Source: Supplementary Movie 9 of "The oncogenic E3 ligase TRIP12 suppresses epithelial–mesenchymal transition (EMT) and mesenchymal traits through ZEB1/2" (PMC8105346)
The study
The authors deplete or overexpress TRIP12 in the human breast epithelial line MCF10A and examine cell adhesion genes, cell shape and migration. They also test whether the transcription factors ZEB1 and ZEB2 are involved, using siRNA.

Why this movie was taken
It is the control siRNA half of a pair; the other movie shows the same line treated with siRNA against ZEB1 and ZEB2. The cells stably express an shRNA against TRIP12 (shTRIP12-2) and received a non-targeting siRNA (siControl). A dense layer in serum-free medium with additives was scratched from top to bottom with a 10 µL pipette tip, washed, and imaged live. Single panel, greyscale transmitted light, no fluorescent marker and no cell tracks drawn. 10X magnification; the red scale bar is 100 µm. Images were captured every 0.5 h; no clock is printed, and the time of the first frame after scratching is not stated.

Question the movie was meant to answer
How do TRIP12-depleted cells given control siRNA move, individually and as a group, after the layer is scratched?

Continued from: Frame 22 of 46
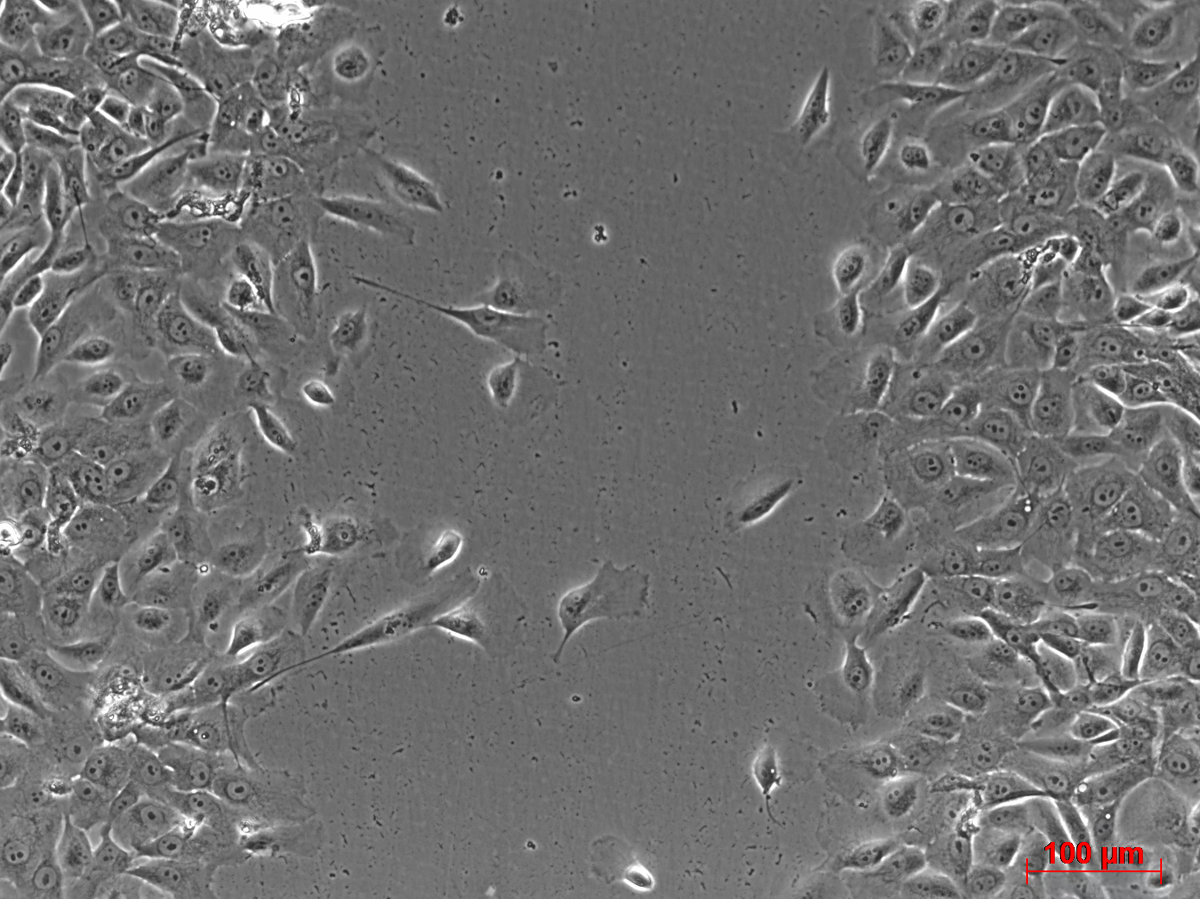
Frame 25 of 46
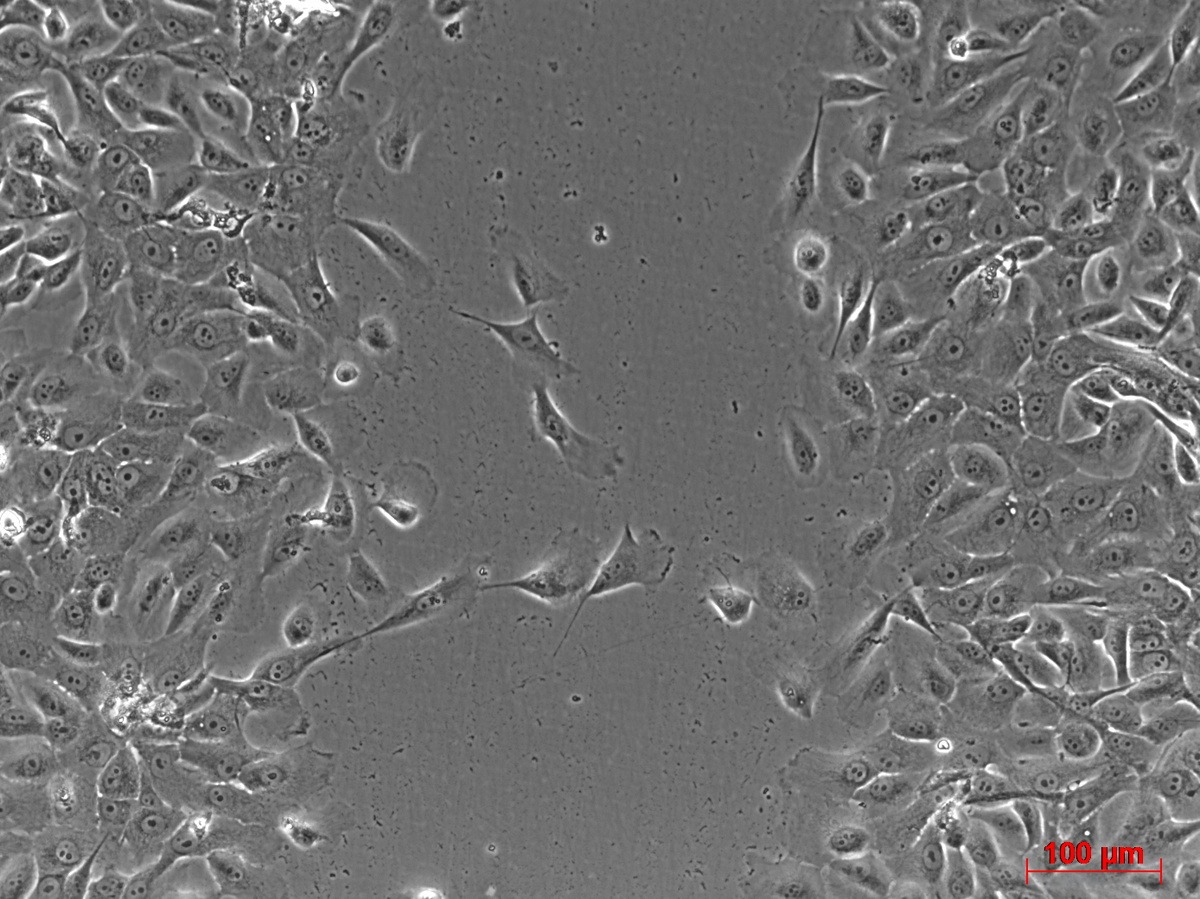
The wound now behaves as a space of roaming cells that meet, link briefly and re-steer, and the right margin adds to them. Two neighbouring right-edge cells leave the layer, one travelling about 105 µm and the other about 50 µm, and they lie side by side again in the open space. On the left, the former follower crawls about 75 µm and reaches the central leader while its rear still touches the long spindle, so three cells form a loose chain. Meanwhile the leader's lamella narrows, then re-forms as a fan, probably as Rac activity is refocused.

The upper group changes its leader. The original upper leader and its follower pull apart until only thin strands join them, and the third cell, which is the early leader overtaken before, goes ahead behind a fan of its own.

Direction is set locally: one cell low in the gap, which came from the right margin, crawls leftward at a steady 55 µm per half hour, the lowest leader turns along the right margin, and the retreating compact cell grows a new fan near the left layer.

Behind the right edge, broad polygonal cells keep continuous, partly beaded borders. Loss of cohesion is therefore strongest at the edge, though junction strength cannot be judged without labels.

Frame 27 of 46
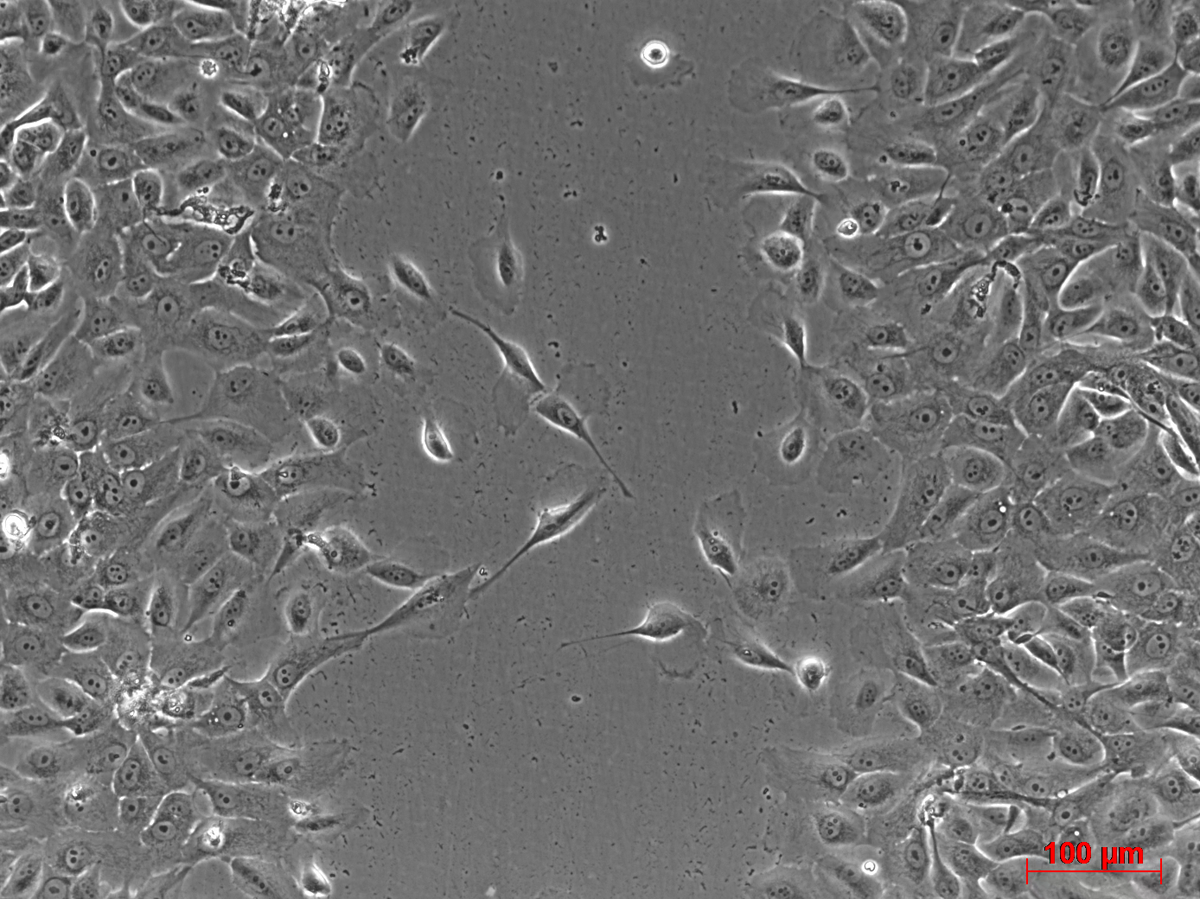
Front–rear polarity is reversible in these cells. The early leader, now at the front of the upper group, loses its fan facing away from the upper follower: it collapses within half an hour into a pointed process, then becomes the tail as a broad lamella spreads on the opposite side. Rac activity has probably shifted, with RhoA-driven contraction taking over the old front. Because the new lamella forms near the follower that now touches it, simple contact inhibition explains this turn poorly; spontaneous repolarization remains possible. The original upper leader meanwhile loses its last thin contact with that follower and moves off alone.

The three-cell chain comes apart at its front: the central leader swings toward cells near the right margin and moves about 50 µm, drawing out a long tail. The former follower keeps its rear at the long spindle but stretches another way.

At the upper right margin, the thin stalk joining two cells is lost, and both then extend lamellae into the wound. On the left, a spindle loses its tie to the layer and shortens by about half within half an hour, again faster at the rear than its body crawls.

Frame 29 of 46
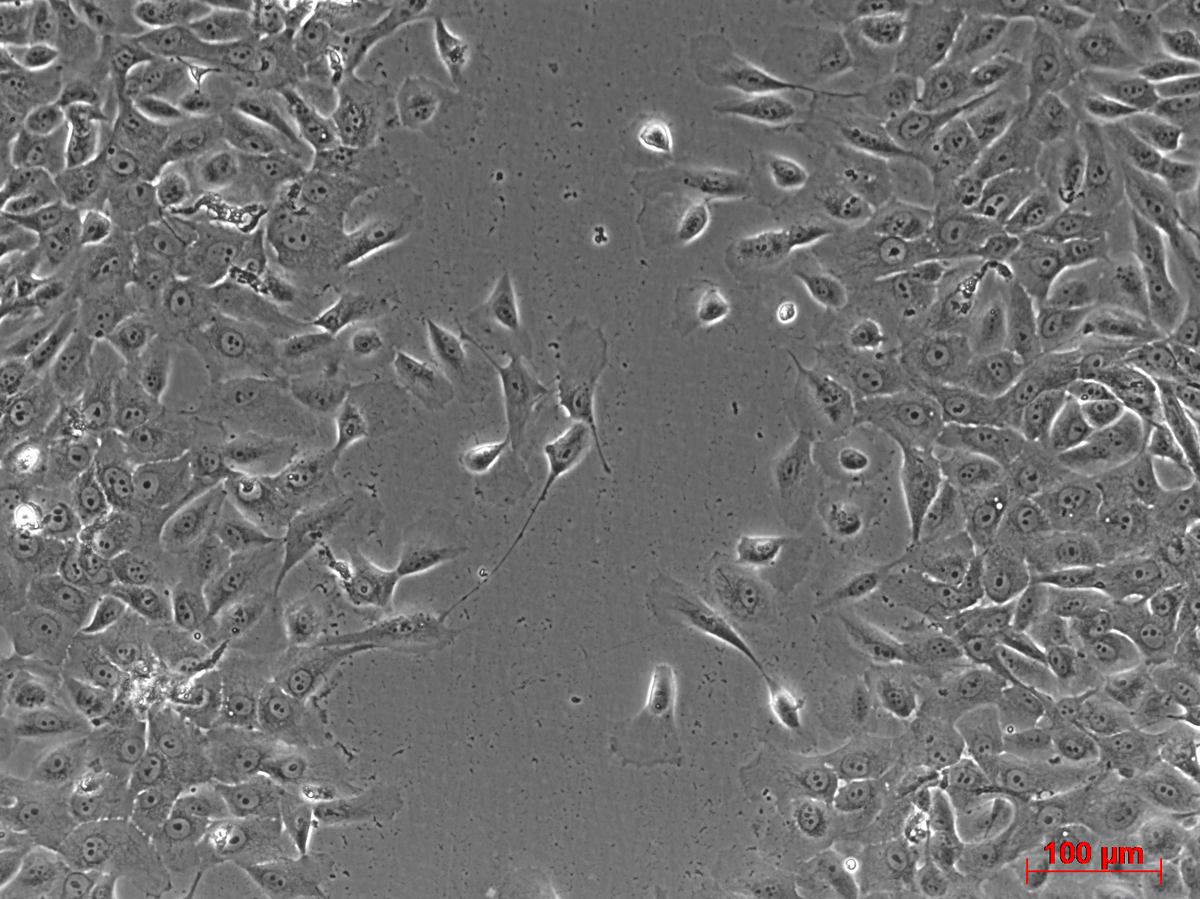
The wound interior is filling with migrating cells, and contact can either turn a cell or hold it. The central leader meets the cells near the right margin and loses its tail within half an hour. It then spreads a new lamella along the wound, away from them, while one of those neighbours stretches into a spindle. Contact inhibition of locomotion would explain this turn well.

The early leader at the front of the upper group behaves differently. It advances only slightly despite its broad new lamella, and the upper follower stays joined to it through a beaded contact. The returning compact cell meets that follower, and the lower former follower crawls about 50 µm into the early leader's rear, still trailing a thread of over 100 µm to the long spindle. The original upper leader, alone a short while before, turns its lamella back toward this group and approaches. Residual adhesion probably makes this loose cluster; lasting E-cadherin junctions are unproven.

The upper right margin sheds more cells, several moving about 50–75 µm. One draws out a tail first, then frees it and becomes compact within half an hour, so release again lags behind protrusion.

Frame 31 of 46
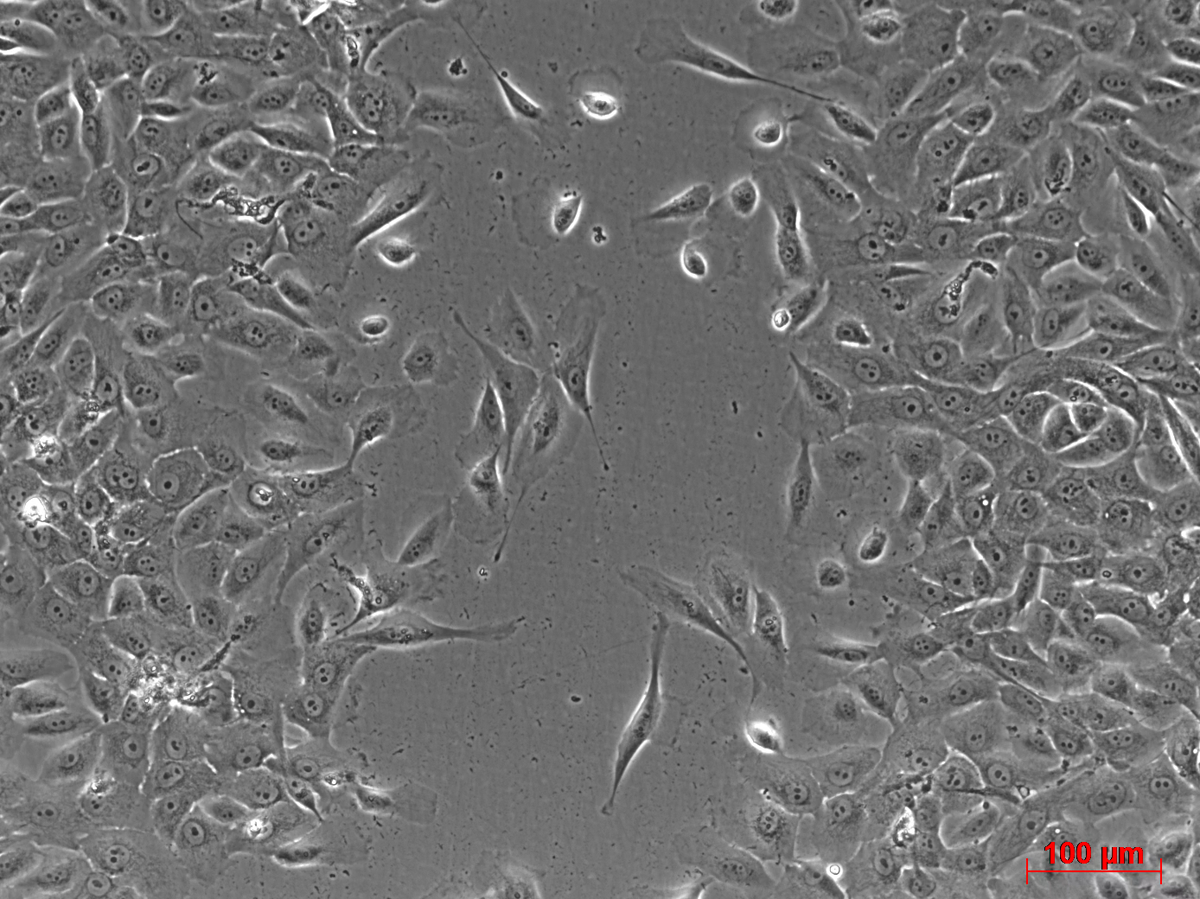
Another right-side cell divides while the wound is still being colonized, just behind the front row. A cell squeezed into a narrow wedge between its neighbours becomes a bright, rounded doublet within half an hour. In the next half hour the two daughters re-flatten among their neighbours, so division again adds cells to the layer rather than freeing them. Rounding fits mitotic cortical tension and loosened adhesions, with integrin contacts probably rebuilt afterwards.

In the left-side cluster, the former follower's thread pulls free of the long spindle and shortens as the cell spreads broadly beside the others. That tie was therefore temporary, yet the cluster holds: the original upper leader comes back against it and another cell joins, strengthening the case for selective adhesion among these cells. The long spindle's free tip extends about 45 µm.

Polarity stays unstable. The central leader's fan collapses, leaving a spindle about 150 µm long, tapered at both ends. Of the right-side escapees, one crawls steadily, about 95 µm into the wound, while another reverses.

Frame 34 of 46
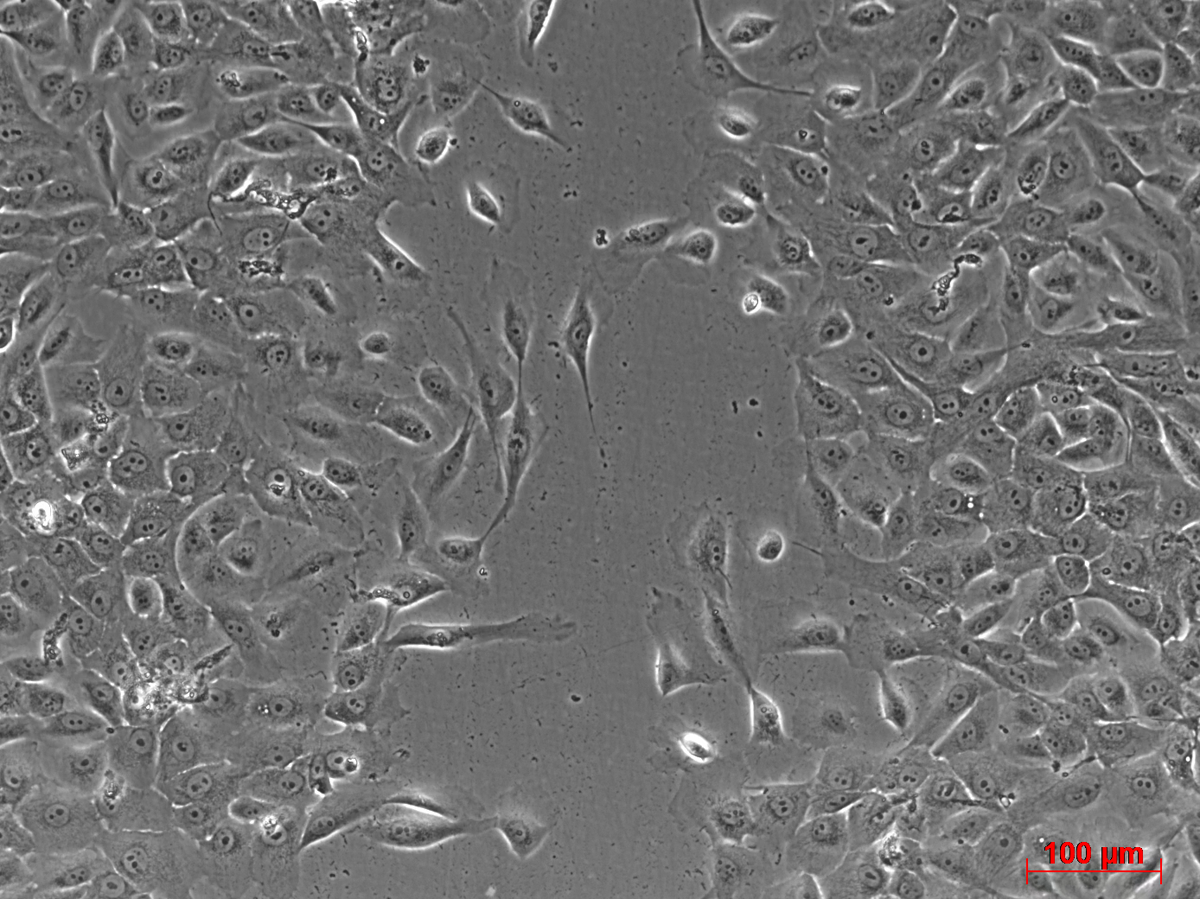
The left sheet is catching up with its own escapees, so the cells close this wound partly by scattering ahead and then being absorbed from behind. Layer cells crawl up beside the left-side cluster. Its lower member narrows and moves about 55 µm toward the lower layer, still touching a neighbour's tail. Adhesion in the cluster is selective but reversible: the early leader at its front parts from it within the first hour and narrows to a spindle, crawling about 30 µm along the wound.

Contact does not always redirect cells. A cell in the open gap travels about 110 µm to the upper left margin and appears to pass a compact cell heading outward; both keep their directions, which weakens contact inhibition as a general rule here.

The central leader re-forms a broad lamella at one end. Its long tail persists until the last half hour, then disappears, probably through myosin-driven retraction. Its neighbours stretch apart yet stay linked by thin processes.

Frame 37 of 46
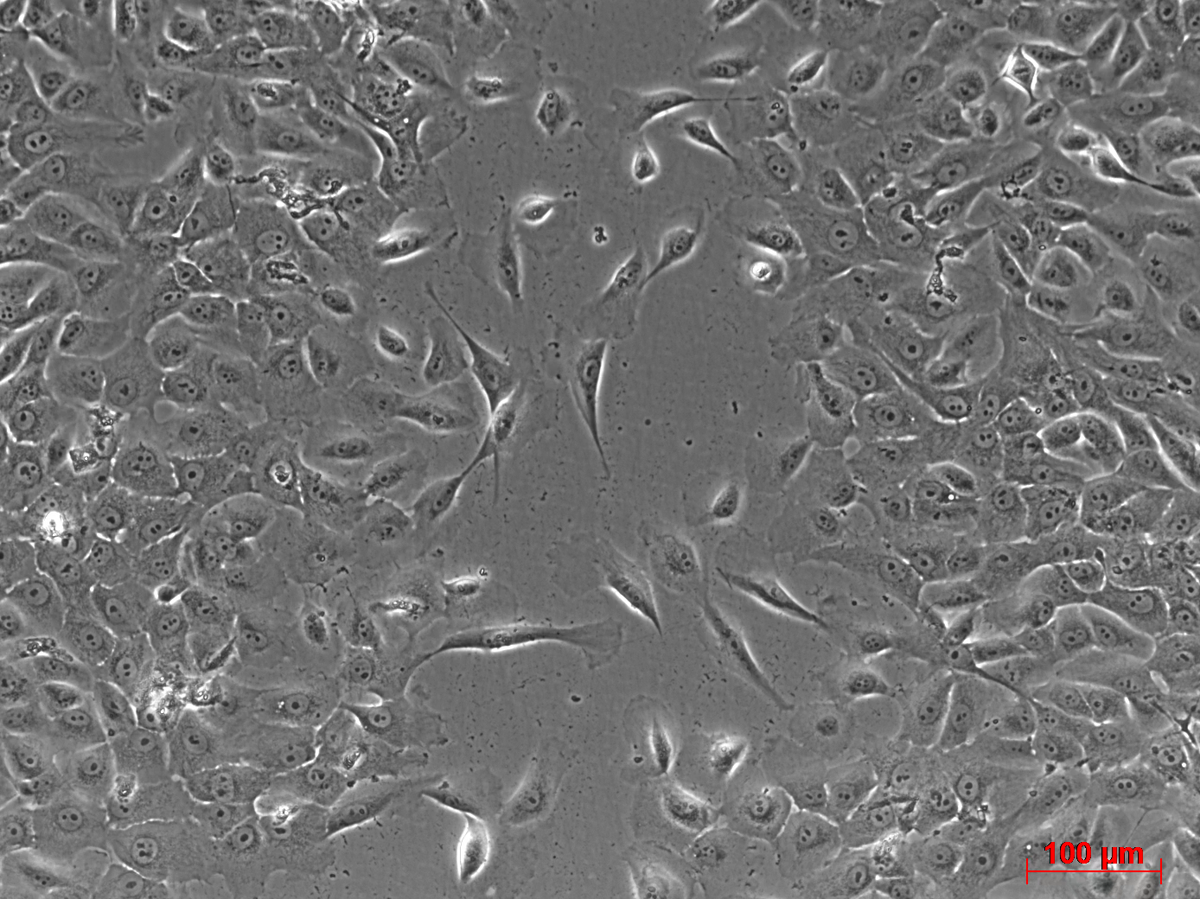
The scattered cells keep re-steering, and one reversal now fits contact inhibition of locomotion well. The early leader, isolated with its old tail pointing along the wound, meets or nearly meets the lamella of a right-side escapee. It loses that tail within an hour, spreads a lamella at the former rear and backs away about 30 µm, then narrows to a spindle again. Probably Rac activity moved to the old rear as RhoA-driven contraction cleared it.

The escapee and its partner stay joined by a thin stalk while their lamellae point in opposite directions, so their link holds against traction, at least briefly. In the left cluster, the original upper leader frees its tail within half an hour and crawls about 45 µm to meet a compact cell, while the others stay attached. The long spindle's nucleus advances about 55–65 µm behind a re-formed fan.

Well behind the right edge, a cell divides: a bright doublet becomes two daughters that begin elongating within half an hour.

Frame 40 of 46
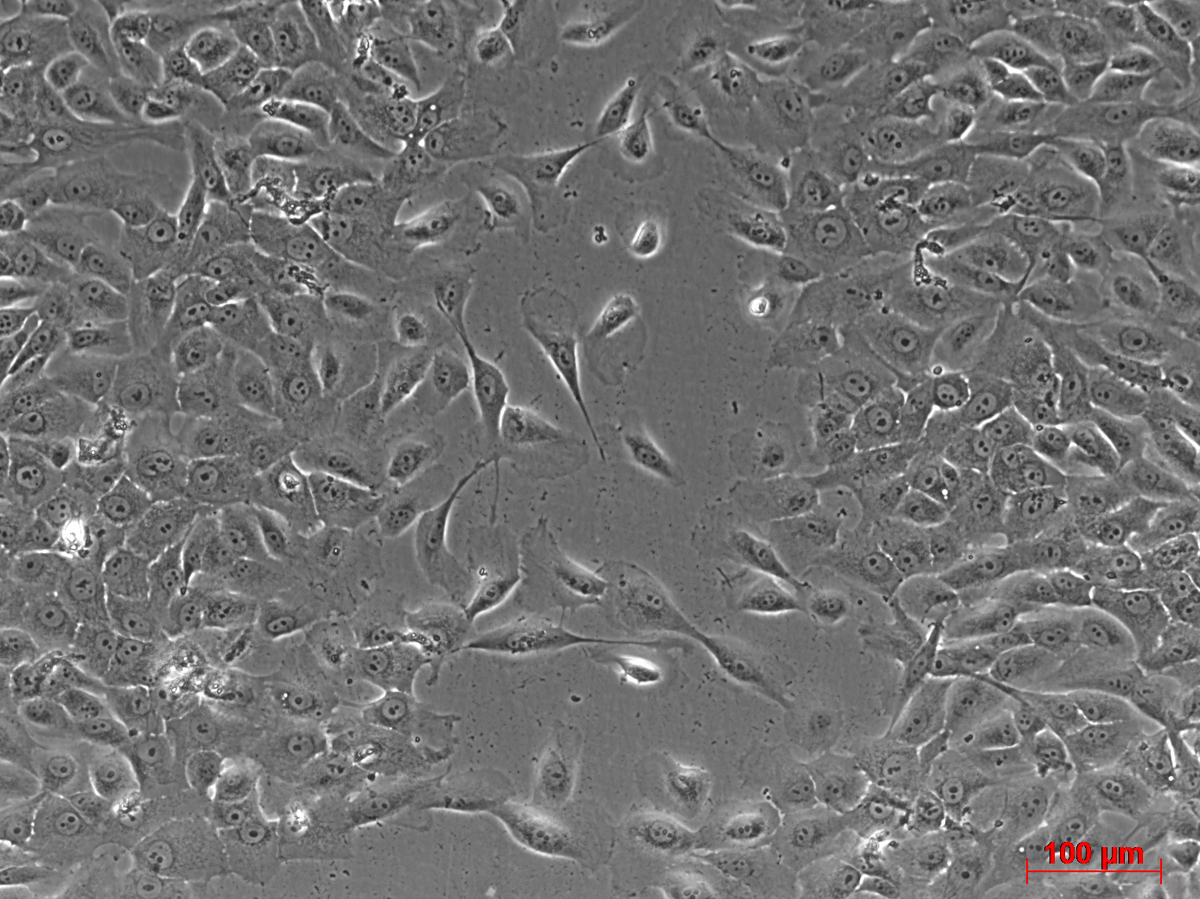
Cells from the two sides are now meeting across the wound, so closure begins as thin bridges rather than two sheets meeting. The long spindle, still held at the left layer, loses its broad fan; its front thins to a process touching the central chain, which appears to reach the right margin. Contact has probably suppressed Rac-driven protrusion locally, though the spindle does not back away. Higher up, a right-side cell crawls about 95 µm to the left margin, still trailing a process toward its former neighbours.

Other links fail: the escapee pair held together until the last half hour, then its stalk parts and one partner rounds. A cell low in the gap also frees its tail, rounds, then re-elongates after moving about 60 µm. It remains single, so this was probably rear release, not mitosis.

Division now occurs in both layers. Two right-side cells, one at the edge and one well behind it, form bright doublets and their daughters re-flatten among neighbours within an hour. In the left layer a polygonal cell draws in with a dark bar across its middle, probably its metaphase plate, and half an hour later two cells lie in its place. The daughters stay within their sheets, so growth helps fill behind the fronts while crawling does the crossing.

